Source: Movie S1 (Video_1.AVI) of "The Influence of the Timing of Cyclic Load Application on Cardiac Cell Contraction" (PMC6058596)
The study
The authors culture neonatal rat heart muscle cells on a soft polyacrylamide gel bonded to a stretchable silicone (PDMS) chamber. They pace the cells electrically, stretch the chamber cyclically at chosen delays after or before the electrical pulse, and monitor beating.

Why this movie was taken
It shows the raw bead signal before and during cyclic stretch. The bright dots are 0.2 µm dark red fluorescent beads embedded in the gel; their displacement reports deformation of the gel. The cells themselves are not labelled. Single panel, spinning disc confocal, 40x air objective, 25°C. Pacing is 1 Hz throughout; stretch (1 Hz, 4% strain, trapezoid about 160 ms wide) starts at 3.27 s, 130 ms after the electrical pulse. The printed clock runs from 0.00 to 5.97 s, about 30 ms per frame. The stretch direction relative to the cell and the scale bar length are not stated in the text available.

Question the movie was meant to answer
How does the bead image behave over time during electrical pacing alone, and after cyclic stretch is added?

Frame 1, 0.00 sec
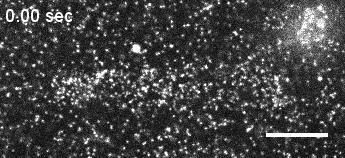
A neonatal rat heart muscle cell pulls on the soft gel beneath it each time it contracts, and the embedded beads report that pull as displacement. In cardiac muscle generally, an electrical pulse depolarises the membrane, calcium enters through L-type channels and triggers further release from the sarcoplasmic reticulum, and myosin then shortens the sarcomeres. Adhesions pass this force to the gel, which springs back as calcium is pumped away and the cell relaxes. The experiment first paces the cell alone, then adds a 4% stretch 130 ms after each pulse, when contraction should already be under way. It asks how an outside load arriving at that phase of the beat affects contraction, in a heart cell that also senses stretch.

The cell is unlabelled, but an elongated band of denser, brighter beads across the middle of the field probably marks its footprint, perhaps because the cell lifts or gathers the gel surface into the focal plane. The hazy bright patch off to one side could be a rounded cell or clumped beads. Counting back from the stretch onset, pulses should fall near 0.14 s, so the cell is probably in diastole, late after the previous beat. One frame cannot confirm this; bead motion must.

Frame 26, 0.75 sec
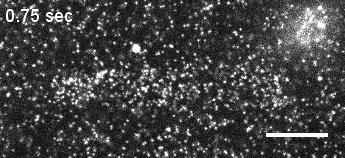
The cell completed one paced beat and is back in diastole, so the two end frames look nearly alike. Beads at both ends of the band stayed at rest through 0.15 s, pulled inward from 0.18 s to a peak near 0.33 s, had almost returned by 0.51 s and then held still. The opposing pulls shorten the band by about 5.3%, with the right end travelling almost twice as far as the left, supporting its reading as the cell's footprint and the first frame as diastole. Beads just beyond the right end follow weakly, as expected when an elastic gel spreads the load.

Onset at 0.18 s fits a pulse shortly before, near the 0.14 s expected. Calcium-activated cross-bridges are probably shortening the cell until about 0.33 s; relaxation then follows as calcium is pumped away and the gel recoils. The full return suggests elastic deformation without adhesion slip. On this beat's timing, a stretch 130 ms after the pulse would begin near 0.27–0.30 s, when the cell has already made about 80–90% of its shortening.

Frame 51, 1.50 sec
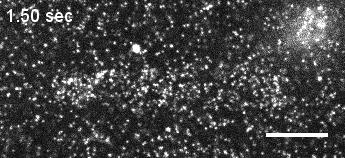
The cell followed the next pacing pulse with a second beat much like the first, and it again ended relaxed. It stayed at rest through 1.14 s with no extra beat seen between pulses. Both ends had pulled inward by 1.26 s, peaked near 1.32 s and were nearly back by 1.50 s. Each phase falls about one second after the first beat, so the cell appears to capture the 1 Hz pacing one-to-one. The same peak shortening, about 5.3%, suggests similar calcium release and cross-bridge recruitment on each beat, though neither is measured here.

At peak contraction, beads along the lower margin of the right half sharpen while a pocket inside it darkens, so the cell probably also tilts or puckers the gel out of the focal plane. A bead beyond the right end moves inward about a third as far as that end. The near-complete recoil again favours firm adhesions on elastic gel, giving a steady unstretched baseline.

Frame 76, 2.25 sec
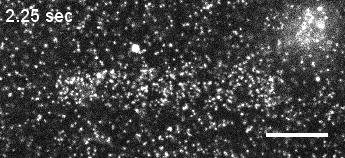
The cell has started its third paced contraction, after a quiet diastole. Its ends stayed essentially still from 1.62 through 2.13 s, with no extra beat in the sampled frames. By 2.25 s both ends had moved toward each other, shortening the footprint by roughly 4.4%. Opposing pulls like these point to a contracting cell rather than stage drift, which would carry all the beads the same way.

Onset by 2.16 s, with a pulse expected near 2.14 s, extends the one-to-one capture to three beats. The previous beats peaked at about 5.3%, so calcium is probably still activating cross-bridges and the cell may shorten further. The darkened pocket and sharper lower margin have returned in the right half, and the bead beyond that end again moves about a third as far, so the cell seems to load the gel through the same adhesions each beat. The long mechanical rest leaves the stretch a stable baseline to act on; it suggests that activating calcium has fallen well before the next pulse.

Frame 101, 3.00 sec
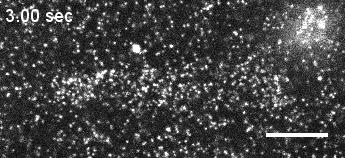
The cell finished its third paced beat and relaxed, completing the unstretched baseline. It went on shortening after 2.25 s, from about 4.4% to a peak of 5.2% near 2.31 s, and by 2.37 s both ends were already slipping outward with about 3.5% left. By 2.49 s they had recoiled almost fully, and they then held still through 3.00 s with no extra beat. Three beats with the same size and time course make a very regular baseline.

The darkened pocket and sharp lower margin were still strong at 2.37 s and faded by 2.49 s, so the puckering appears to follow tension and release with it. Falling calcium is probably letting cross-bridges detach while the elastic gel helps re-lengthen the cell.

The next pulse is due near 3.14 s. On this beat's timing, stretch at 3.27 s would meet the cell near peak shortening, not early in its rise.

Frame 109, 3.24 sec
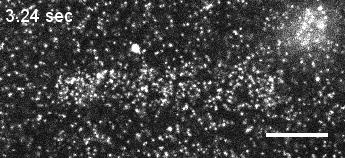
The cell has answered the fourth pulse and is well into its last contraction before stretch. It rested through 3.12 s, with the first slight inward movement at 3.15 s. Both ends were clearly drawn in by 3.21 s and further in by 3.24 s. The footprint has shortened by about 4.6%, nearly nine-tenths of the earlier peaks, and the right end covered most of its path between 3.15 and 3.21 s, so cross-bridges probably engage quickly once calcium rises.

With a pulse expected near 3.14 s, mechanical delay looks short, though 30 ms sampling cannot resolve it. The sharper lower margin and dark pocket have returned, suggesting that tension again puckers the gel.

Distant beads barely move while the two ends approach each other, so this is the cell's own pull rather than chamber stretch. Stretch at 3.27 s should therefore meet a cell already heavily shortened, probably with many cross-bridges attached, which supports the near-peak timing proposed earlier.

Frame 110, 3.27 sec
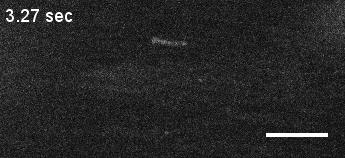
The chamber has begun to stretch, hauling the gel and the still-attached cell sideways while the cell is probably near peak contraction. The brightest bead, just above the footprint, has left its 3.24 s position and become a streak about half a scale bar long, pointing nearly along the cell's long axis toward its right end. The hazy patch has shifted the same way. This is shared motion, unlike the opposing pulls of a beat, and far larger than the cell's own shortening. Most of it is probably bulk travel of the gel, so the streak does not measure the 4% strain, and it only suggests that the load runs along the cell.

The other beads are smeared by the motion, and most of the field's light disappears in one frame, which smearing alone would not do, so the gel is also leaving the focal plane and the cell's length cannot be read here. If strain reaches the sarcomeres, attached cross-bridges and titin should resist it, raising tension, and stretch-sensitive channels might open; none of this is visible.

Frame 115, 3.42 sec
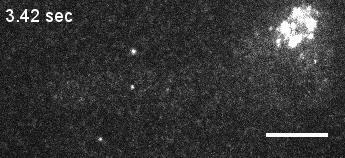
The chamber releases its first stretch while the cell is already well into relaxation, and by 3.42 s the cell has nearly regained its resting length. Lateral travel reverses between 3.36 and 3.39 s: two isolated beads jump back about three-quarters of a scale bar, opposite to the 3.27 s travel, then nearly stop by 3.42 s. That roughly fits the end of a pulse about 160 ms wide. The blank images at 3.30–3.33 s reflect focus loss and hide the peak.

The footprint's bead pattern is back at 3.42 s, very faint and blurred but recognisable, with both ends within about 0.5% of their resting separation. Unstretched beats kept just under 1% at this phase, so the cell relaxes on schedule; any slight lead is within the uncertainty. In rat trabeculae, a stretch late in the twitch speeds cross-bridge detachment (PMC10911597); no clear effect of that kind shows here.

The hazy patch now resolves into clustered bright points, favouring clumped beads, possibly on a rounded cell. It shifts by about half a scale bar between 3.39 and 3.42 s while the isolated beads barely move, so it may be loosely attached above the gel, making it an unreliable strain marker.

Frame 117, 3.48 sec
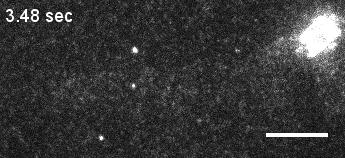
The cell has finished relaxing: the blurred bead pattern of its footprint shows both ends back at their resting separation at 3.48 s, within a few tenths of a percent, much as in unstretched beats at this phase. The peak of this loaded beat was hidden, but its end was not delayed. The chamber's main release is over too: three isolated beads keep their spacing and creep together by only a few percent of the scale bar, and the faint footprint moves just as little, so the cell's own gel surface is nearly at rest.

The bead cluster still travels more than a third of a scale bar toward the cell's right-hand side, slowing as it goes, and blurs from separate points into a glow. It is probably settling on a compliant attachment while the focal plane shifts, perhaps back toward the gel surface. A rounded cell lagging in the fluid or depth-dependent gel shear could explain this. Because the gel beneath is almost still, the cluster's motion says little about load on the cell.

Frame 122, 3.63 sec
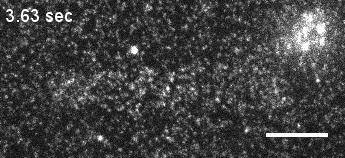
The cell survived the first stretch still attached and is back in diastole. Its footprint re-emerges by 3.57 s as the focal plane returns to the gel surface. Beads at both ends then hold position through 3.63 s, with resting separation matched to within about 0.4%, no opposing pull and no clear dark pocket. About 0.5 s after the pulse, unstretched beats were also at rest, so there is no sign of prolonged contraction; only the loaded peak and the earliest relaxation occurred out of view. Low diastolic calcium probably leaves few cross-bridges attached.

The bright bead above the footprint barely moves throughout, which agrees with a gel nearly still by 3.48 s. A bead over the footprint vanishes as it returns, supporting the idea that some isolated beads lay at another depth.

The cluster swings back by about a fifth of a scale bar by 3.51 s and then nearly settles, suggesting damped recoil rather than steady travel. Nearby beads brighten in a sloping trail before the wider surface sharpens, so something there, perhaps a rounded cell, may be deforming the gel.

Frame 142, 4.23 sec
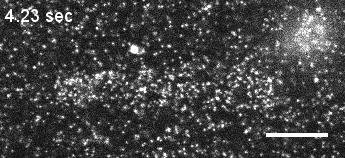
The cell has captured the fifth pulse and is contracting strongly again, so one stretch during a beat did not stop it from answering the next pulse. Its ends stayed nearly still from 3.84 through 4.11 s, with no stretch-triggered beat. Both ends have started inward at 4.14 s, and by 4.23 s the footprint has shortened by about 4.6%. The bright bead above the footprint hardly moves, so this is active pull before the second stretch, due near 4.27 s.

Shortening matches the previous unstretched rise at the same phase almost exactly, suggesting that calcium release, cross-bridges and adhesions still work much as before. The onset comes 0.99 s after the last one on the printed clock, so the pulse probably falls slightly before the 4.14 s expected. The bead beyond the right end again moves inward about a third as far.

The whole gel, cell included, now rests a few percent of a scale bar from its old position, a shared offset that leaves the cell's resting length unchanged. The surface beads sharpen fully only by 3.84 s while the cluster fades to haze, supporting different depths.

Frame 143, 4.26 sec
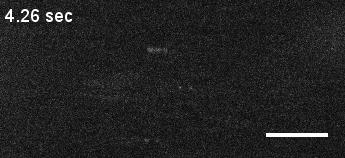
The chamber has begun its second stretch, carrying the gel and the actively shortened cell along together, so the load again lands near peak contraction. The bright bead above the footprint has been swept up to half a scale bar toward the cell's right end and smeared in nearly the same direction as at 3.27 s. A faint haze from the footprint's left part seems shifted in the same direction, which suggests shared gel travel rather than the cell's opposing pulls. Most beads are lost to motion and defocus, so neither strain nor cell length can be read.

This onset comes 0.99 s after the first on the printed clock, the same interval as between the two contraction onsets, so the delay between pull and stretch is preserved. The nominal 4% strain is similar to the cell's own shortening, so if it reaches the sarcomeres it could largely offset that shortening. In cardiac muscle generally, lengthening attached cross-bridges raises force briefly; whether this happens here is not visible.

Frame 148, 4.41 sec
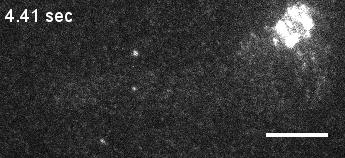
The chamber has released its second stretch and the cell has almost completed its relaxation. After near-blank images at 4.29–4.32 s, two isolated beads jump back between 4.35 and 4.38 s by nearly the same distance, about 0.7 scale bar, then creep only a few percent further by 4.41 s. Such uniform motion is mostly bulk return of the gel, about 1 s after the first release, so the load is repeating reliably.

The footprint is only a faint haze, but its blurred bead pattern puts both ends within about 0.5% of resting separation at 4.41 s. Unstretched beats kept just under 1% at this phase, so relaxation is at least not delayed, although the loaded peak stays hidden. In cardiac muscle generally, lengthening raises the myofilaments' calcium sensitivity and release lowers it; falling calcium and unloading might therefore act together here to detach cross-bridges.

The bead cluster again travels over half a scale bar between 4.38 and 4.41 s, largely across the cell's axis, while the isolated beads nearly stop. This repeat favours a compliant attachment recoiling each cycle, though a focal shift through a tilted clump could contribute.

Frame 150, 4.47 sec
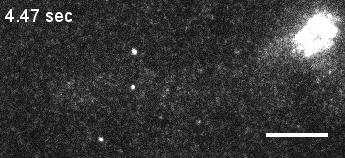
The cell has relaxed on schedule after its second stretch. Its footprint is still only faint speckle, yet the blurred pattern places both ends within about 0.5% of resting separation at 4.44 and 4.47 s, when unstretched beats had also recoiled almost fully. So the release was not followed by prolonged contraction, which suggests that falling calcium still set the end of the beat. The three isolated beads keep their spacing and creep together by only about 3% of the scale bar, which fits residual settling of the gel rather than opposing pulls. They sharpen while the footprint stays hazy, so the focal plane probably lies at their depth, not the cell's.

The bead cluster travels a further 0.4 scale bar, now mostly along the cell's axis toward its right-hand side, and its separate clumps merge into a glow. The same sequence at this phase of the first stretch suggests a reproducible mechanical response. Its turn from across the axis, however, weakens my simple-recoil reading at 4.41 s: a swinging attachment, or focus sweeping through a tilted clump, fits better.

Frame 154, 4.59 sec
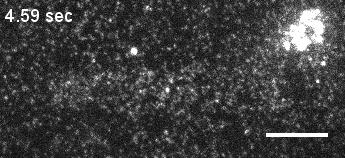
The cell has come through its second stretch still attached and relaxed, about 0.45 s after the expected pulse, when unstretched beats had also recoiled. Its footprint re-emerges by 4.56 s and is about half as sharp as before stretch by 4.59 s; both ends match their resting separation to within about 0.4%, with no opposing pull, so no meaningful contraction persists. Only the loaded peak and the first part of relaxation escaped view. Low diastolic calcium probably leaves few cross-bridges attached.

The cluster swings back about a quarter of a scale bar by 4.50 s, then nearly settles, repeating the first cycle. The isolated beads neither move nor change focus during that swing, which favours real motion of a compliant attachment over the focal sweep I offered at 4.47 s. Two of them vanish as the footprint returns, again placing them at another depth. Nearby beads brighten in a sloping trail before the wider surface sharpens, then fade, so the gel there is probably locally tilted.

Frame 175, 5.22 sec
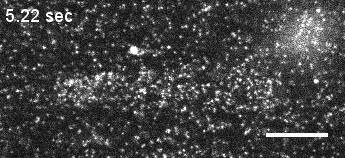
The cell has captured the sixth pulse and is contracting again just as the third stretch seems to arrive. Its ends held their resting separation from 4.68 through 5.10 s, with no extra beat, so I see no lasting shortening from the second stretch. Inward movement shows at 5.13 s, and by 5.22 s the footprint has shortened by about 4.6%, the same as at this phase of the last unstretched beat and of the beat after one stretch, while the bead beyond the right end moved in about a third as far. Two loaded beats have therefore not visibly weakened the early pull or its adhesion.

The bright bead above the footprint keeps its core in place but gains a faint tail toward the cell's right end. Gel travel probably began late in this exposure, slightly ahead of the expected 5.27 s. The contraction began correspondingly early, because beats recur every 0.99 s on the printed clock, so the delay between them is roughly kept. Shared travel cannot account for ends moving in opposite directions.

The surface sharpened fully only by about 4.9 s, the footprint's right half lagging nearby gel at 4.80 s, probably because of a local height difference.

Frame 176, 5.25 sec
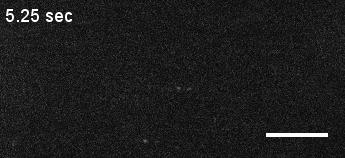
The cell is being stretched for the third time, close to its own peak of contraction, but its response is out of sight. Its footprint, the bright bead above it and the cluster have all vanished within one 30 ms step, leaving three faint points. Most of the field's light has gone, which points to focus loss. Two of the points lie side by side along the cell's axis, under a fifth of a scale bar apart; the second stretch showed isolated beads doubled in the same way, so this pair is probably one bead caught at two moments while the gel was still travelling. The points may be isolated beads seen in earlier cycles, brought near focus as the gel shifts in depth.

The dark image confirms that stretch was beginning at 5.22 s. It arrives about one frame early on the printed clock, but the contraction also began early, at 5.13 s, so the delay is not clearly shorter.

About 120 ms after that first inward movement, many cross-bridges are probably still attached. If the strain reaches them, it should oppose shortening and raise tension; neither is measurable here.

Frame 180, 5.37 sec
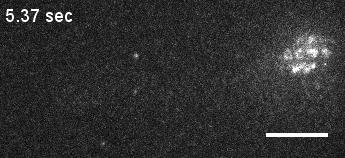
The chamber held the cell in its third stretch through the probable peak of contraction, then let it go when relaxation should already be about half done, since unstretched beats kept roughly 2–3.5% shortening at this phase. Two faint points seen at 5.25 s have the spacing of two isolated beads that reappear at 5.34 s, so they are probably the same beads. They were displaced by almost the same distance along the cell's axis at 5.25 and 5.34 s, then jumped back about 0.7 scale bar by 5.37 s. This fits a fast-edged trapezoid, though the beads cannot be followed in between, and the near-total loss of light there points to focus loss.

The cluster returns with these beads, moving by a similar amount, so it seems to follow the gel during the main release.

The footprint is too faint for contraction to be read reliably. If strain reaches active sarcomeres, the loading is eccentric: the chamber does work on attached cross-bridges, then unloads them as calcium probably falls.

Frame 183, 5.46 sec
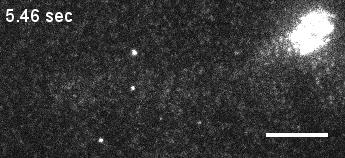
The cell has relaxed again after its third stretch. The blurred bead pattern of its footprint shows about 0.5% shortening left at 5.40 s and a few tenths of a percent or less at 5.43–5.46 s, close to the unstretched beats at the same phases. So three loaded beats in a row ended on time, although their peaks stayed hidden. The three isolated beads keep their spacing while creeping about 6% of the scale bar, and they are nearly still by 5.43 s, which fits gel settling after release rather than a cell pulling. In cardiac muscle generally, the sarcoplasmic reticulum pump clears calcium at this stage and cross-bridges detach.

The cluster followed the gel during the main release but now departs from it. It jumps about 0.6 scale bar largely across the cell's axis by 5.40 s, then turns back mostly along the axis, covering about 0.25 and then 0.15 scale bar per frame as it merges into a glow. This third repeat, slowing each frame, supports a compliant attachment swinging and settling, perhaps under fluid drag. Its outline also changes, so tilt or focus may contribute, and its path should not be read as strain on the cell.

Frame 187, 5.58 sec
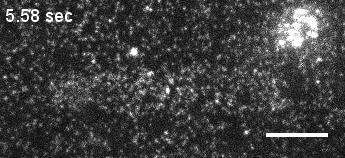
The cell has come through its third stretch still attached and relaxed, about 0.44 s after the expected pulse. Its footprint re-emerges by 5.55 s, and both ends hold their resting separation to within about 0.3% through 5.58 s, so neither opposing pull nor lasting shortening is visible. The loaded peak again happened out of view. Calcium is probably back near its diastolic level, with few cross-bridges attached.

The cluster swings back about 0.3 scale bar by 5.49 s and nearly settles, while the isolated beads stay put, completing the same damped cycle.

Beads near the cluster brighten first, then the footprint leads the gel around it at 5.55 s, and the gel above it catches up by 5.58 s, when the whole surface is still only about half as sharp as at rest. The cell may therefore hold its gel at a slightly different height even at rest, perhaps through resting tension, although uneven gel could do the same. Two isolated beads vanish or fade as the footprint returns, but the bright one above it remains.

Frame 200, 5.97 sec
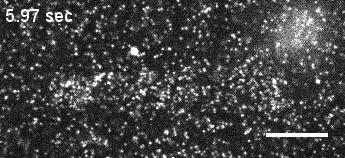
The cell spends the rest of the movie in diastole, before a pulse expected near 6.1 s. From 5.58 to 5.97 s its two ends keep their resting separation to within about 0.2%, with no extra beat, and from 5.76 s the ends and the bead beyond the right end hold still. Low diastolic calcium probably leaves few cross-bridges attached.

Focus wavers as it recovers: sharpness is about three-quarters of its resting value at 5.70 s, the footprint leads the gel around it at 5.76 s, and the two even out by 5.85 s. The footprint may therefore lie at a slightly different height from its surroundings, so the resting cell may lift or dent its gel.

Overall, pacing alone gave small opposing pulls; stretch added shared gel travel and defocus. Capture and the early rise of contraction persisted unchanged after one and two stretches, and all three loaded beats ended on time. Their peaks stayed hidden, so whether load changed maximum shortening is unknown.

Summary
A neonatal rat heart muscle cell beat against soft gel, whose embedded beads reported its pull. In cardiac muscle, each electrical pulse triggers calcium release; cross-bridges then shorten the sarcomeres, adhesions pass the force outward, and gel recoil and calcium removal restore resting length. Neither calcium nor force was measured here.

The cell gave three complete unstretched beats, nearly identical, with peaks near 0.33, 1.32 and 2.31 s. Its ends approached by about 5.3%, then recoiled and stayed quiet. A fourth contraction had reached 4.6% at 3.24 s when stretch began at 3.27 s. Stretch returned at 4.26 and 5.22–5.25 s, each time carrying gel and cell along together and hiding the peak. Releases came near 3.39, 4.38 and 5.37 s, by which time an unstretched beat is more than half relaxed. The cell contracted on schedule at 4.23 and 5.22 s, after one and two stretches, with the same 4.6% shortening at the same phase, and it was at rest at the end. Beats and stretches both recurred about every 0.99 s on the printed clock, so load met near-peak contraction each time.

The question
The movie answers this largely. Under pacing alone, the image is stable in diastole (0.00 s). Once per second the cell's ends pull toward each other while distant beads barely move (3.24 s). With stretch added, a much larger shared displacement and loss of focus overlay that signal. For about 0.1 s per cycle the image is blank or smeared (3.27–3.36 s). From about 3.42, 4.41 and 5.40 s the footprint's bead pattern is faint and blurred but still recognisable, and it shows the cell within about 0.6% of its resting length, no later than in unstretched beats. Full sharpness takes until about 0.5 s after stretch begins. The pattern then returns at the same cell length, with a small shared offset of a few percent of the scale bar that grows over the cycles (compare 0.00 and 5.97 s). Early contraction and the end of relaxation are therefore readable under load; peak contraction and the actual strain are not, so this movie cannot show whether stretch changed maximum shortening.

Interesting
1. The cell appears to pucker its gel. A dark pocket and sharper lower margin formed in the right half during contraction and faded with relaxation, which could mean uneven adhesion or out-of-plane force. The repeat is fairly certain, its cause is not. Test with fast 3D traction microscopy and labelled adhesions.

2. The cell's pull reaches beyond its footprint. A bead past the right end moved inward about a third as far as that end on every beat. In other work, neonatal heart cells about 100 µm apart on an elastic gel synchronised without contact, and an inert probe deforming the gel could pace them (reviewed in PMC5797104). I am confident of the motion here, not of any signalling. Test by mapping displacement against distance at several gel stiffnesses while imaging calcium in a neighbour.

3. Stretch left no visible extra beat or lasting shortening in the readable intervals (about 3.42–4.11, 4.41–5.10 and 5.40–5.97 s). Either stretch-sensitive currents stayed below threshold, or stretch fell within the refractory period. In spontaneously beating fetal or neonatal mouse cultures, 5% strain did raise beat rate briefly, and blocking contraction reduced that response while a stretch-channel blocker did not (PMC9541716). Confidence is moderate, since the brief blank intervals could hide events. Test with calcium or voltage imaging while stretching in diastole and at higher strain, with stretch-channel blockers and with a myosin inhibitor.

